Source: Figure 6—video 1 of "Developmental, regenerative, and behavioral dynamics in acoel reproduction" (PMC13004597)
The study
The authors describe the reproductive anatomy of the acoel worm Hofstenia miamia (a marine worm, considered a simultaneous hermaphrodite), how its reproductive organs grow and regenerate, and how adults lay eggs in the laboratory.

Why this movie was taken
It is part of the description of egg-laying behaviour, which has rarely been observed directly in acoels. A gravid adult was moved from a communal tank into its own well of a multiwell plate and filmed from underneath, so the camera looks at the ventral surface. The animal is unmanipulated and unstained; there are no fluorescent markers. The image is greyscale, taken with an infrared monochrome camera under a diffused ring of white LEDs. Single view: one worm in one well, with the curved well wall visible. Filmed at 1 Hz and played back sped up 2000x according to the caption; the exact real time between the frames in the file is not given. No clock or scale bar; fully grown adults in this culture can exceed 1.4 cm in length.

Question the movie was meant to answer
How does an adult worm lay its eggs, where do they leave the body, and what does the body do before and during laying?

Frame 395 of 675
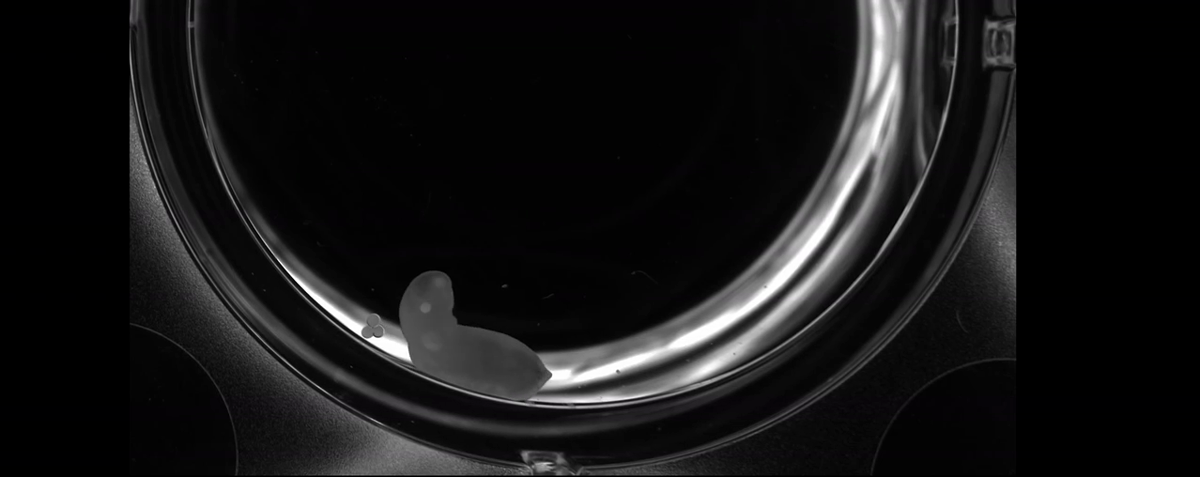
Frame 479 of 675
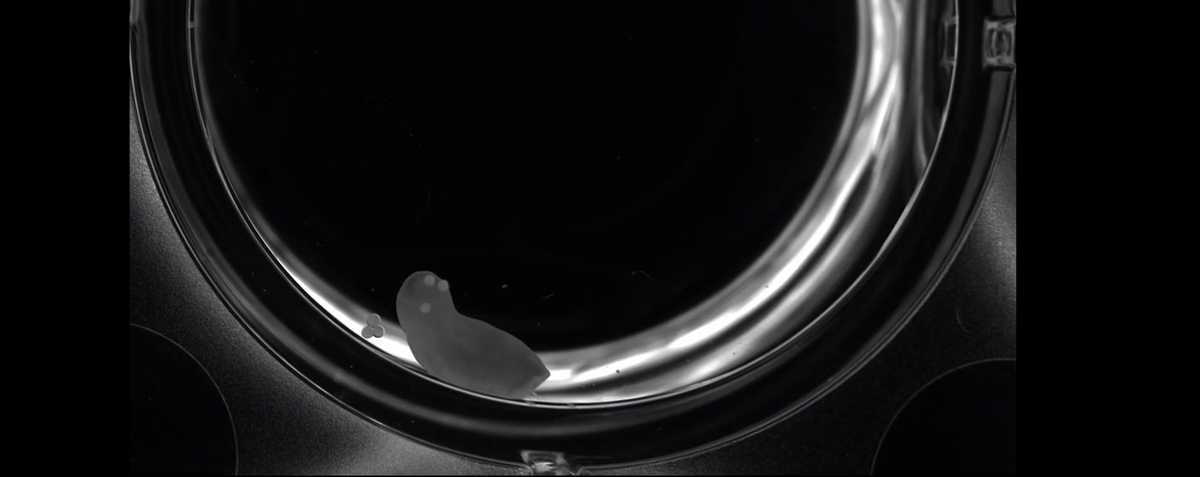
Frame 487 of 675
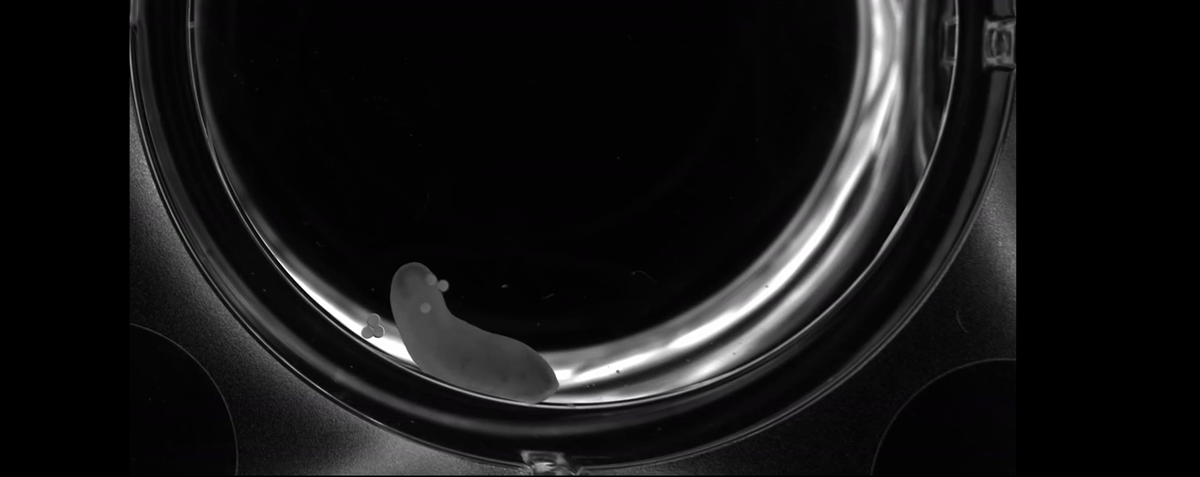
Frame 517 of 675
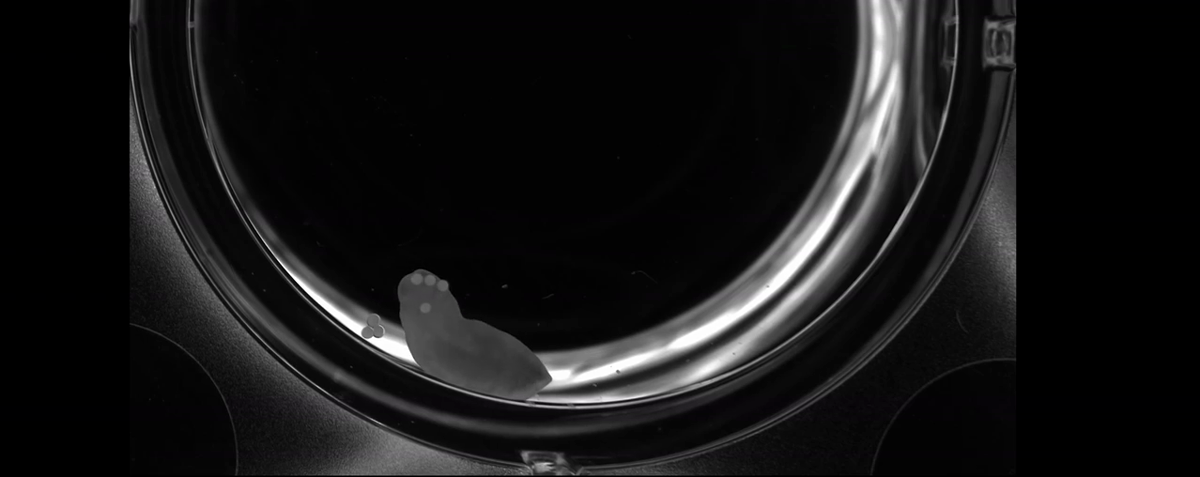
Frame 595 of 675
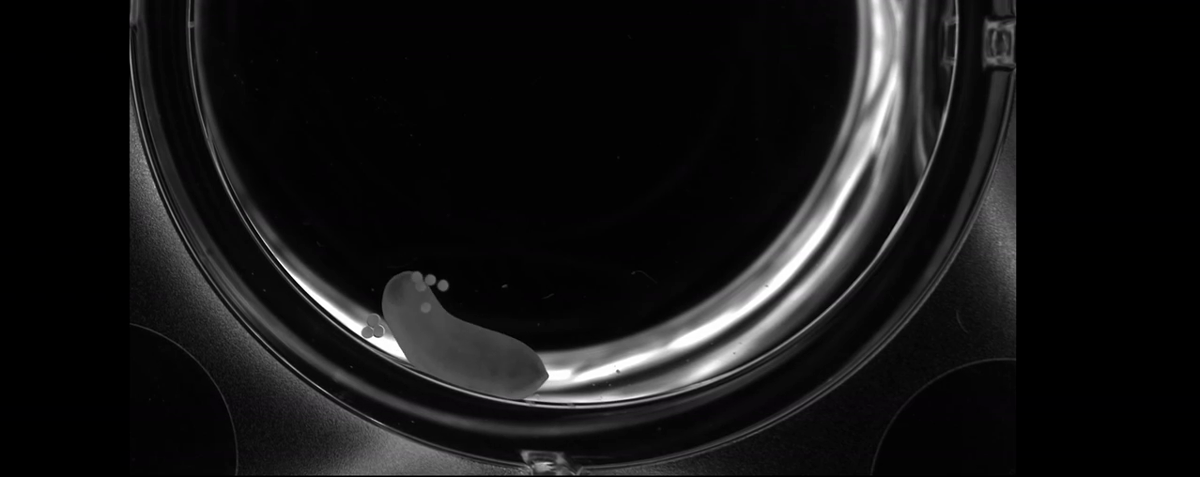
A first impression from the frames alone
Eggs are placed as a row, then a nested second row, giving a close-packed single layer. The frames show the fifth, sixth and seventh eggs laid in order as a near-touching row, advancing by about one egg width toward the wall side. The eighth and ninth then sit in the notches on the trunkward side of that row. The earlier triplet is also close to an equilateral triangle (277 onward). No egg overlaps or sits clearly apart within a cluster. This is tidier than eggs simply dropped under a head that sweeps widely between layings. Inference: the worm may use touch on laid eggs to position its mouth, or sticky eggs may settle passively into notches beside their neighbours. The notes report clusters but not this order of packing.

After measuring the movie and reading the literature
Worm lays eggs side by side, loosely packed
One Hofstenia worm laid five eggs one at a time, three in a loose row and then two beside it, and the eggs followed where its head pointed, but the grouping was not close-packed and whether the worm feels for earlier eggs is untested.

What decides the cause could not be tested: no other egg-laying movie, no bead experiment, no access to the deposited egg coordinates. What follows rests on one worm and two clusters.

The laying order is as the first reader described. In the second cluster, eggs 5, 6 and 7 appear through the head at frames about 395, 437 and 497 and form a slightly bent row heading toward the wall; eggs 8 and 9 follow at about 551 and 641 on the trunkward side. Eggs stay put once laid.

The cluster is not close-packed. Row neighbours lie 1.25 and 1.34 diameters apart, and only two of seven neighbour pairs are near contact, against seven of seven in a hexagonal patch. One of these, 7-8, overlaps in projection, and egg 8 is off-centre in its notch. The triplet is tighter and roughly equilateral, by eye.

Egg position follows the head. Across five layings, head position at laying predicts the egg's final site (r 0.99 and 0.96), so the row follows drift of the head toward the wall. This suggests eggs stay where the mouth leaves them. Shifts after first appearance do not argue for docking: egg 5, with no adjacent neighbour, moves most and egg 9 least.

Is the worm aiming beside its earlier eggs? The evidence is mixed. Simulated non-overlapping drops from head-centre positions match the observed spacing with a lenient exclusion distance (p about 0.5) and marginally with a stricter one (p 0.05-0.085). But that centre moves less than the mouth. Scaled to the mouth, the cluster is more compact than the window's positions predict (mean pair p 0.028 and 0.005); restricted to heads near each laying, p is 0.087 and 0.018. The triplet leans the same way (p 0.06 and 0.009). Near contacts are not in excess in any head model. Thus the mouth may return to one small area more than it dwells there, yet without precise nesting. Returning to a site for any reason, with a solid egg blocking its own place, predicts this as well as touch does. Something must keep eggs apart, since unconstrained drops rarely avoid overlap, but whether that is mechanical or sensed was not tested.

The paper reports mouth placement, probable mucus, single-worm clutches and adding to clutches, without order or spacing. Figure 6I and 6J show, by eye, gapped strings, touching patches and voids, so strict packing does not look general. Ordered single-layer laying is known in insects such as lanternflies. I read this as a loose clutch, with guided return possible but unproven.

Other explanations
1. Touch- or chemically guided return beside laid eggs (about 30%). For: both clusters are more compact than the stricter head models; unconstrained drops avoid any pair under 9.4 px in only 0.3-5% of draws depending on model; egg 9 first appeared 0.7 px from its final site. Against: gaps up to a third of an egg, off-centre egg 8, no excess of near contacts. A worm that returns to one spot for any other reason predicts the same.

2. Sticky eggs settle passively into notches (about 10%). For: mucus attachment is likely according to the paper; eggs 6, 7, 8 shift 3.2, 3.0, 2.4 px after first appearing. Against: egg 5, with no adjacent neighbour, shifts most (4.8 px); egg 9 barely shifts; final sites follow head position. First positions come from faint, low-contrast fits with errors of a pixel or more.

3. Projection or codec artefact (about 5%). The 7-8 overlap needs a second view, but final centres are stable.

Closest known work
PMC13004597 (opened): nearest; same animal and movie. Same: mouth placement, single-worm clutches, adding to old clutches. Left as new: the order and spacing of five eggs in one clutch, and that egg sites follow head position.

PMC10926464 (opened): spotted lanternfly eggs in single-layer masses of 1-13 columns. Same kind: ordered single-layer laying; differs in being an insect, with regular columns and many masses.

PMC13027054 (not opened; abstract): fruit fly egg volatiles attract laying. About attraction to eggs, not packing.

PMC4858218 (not opened; abstract): planarian capsule deposition without gametes; no packing.

Eight searches returned no measured egg packing in an acoel. Older acoel papers cited by the source were not reachable.

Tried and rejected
My first conclusion, that the head centre's small spread (0.56 x 0.35 egg diameter) fully explains the cluster, was narrowed: that proxy understates mouth movement. Geodesic head tip jumped around the head. First simulation returned nothing; rerun. Automatic triplet fit failed. Emergence shifts as evidence of docking rejected: the isolated egg 5 shifts most. First crops missed the cluster.

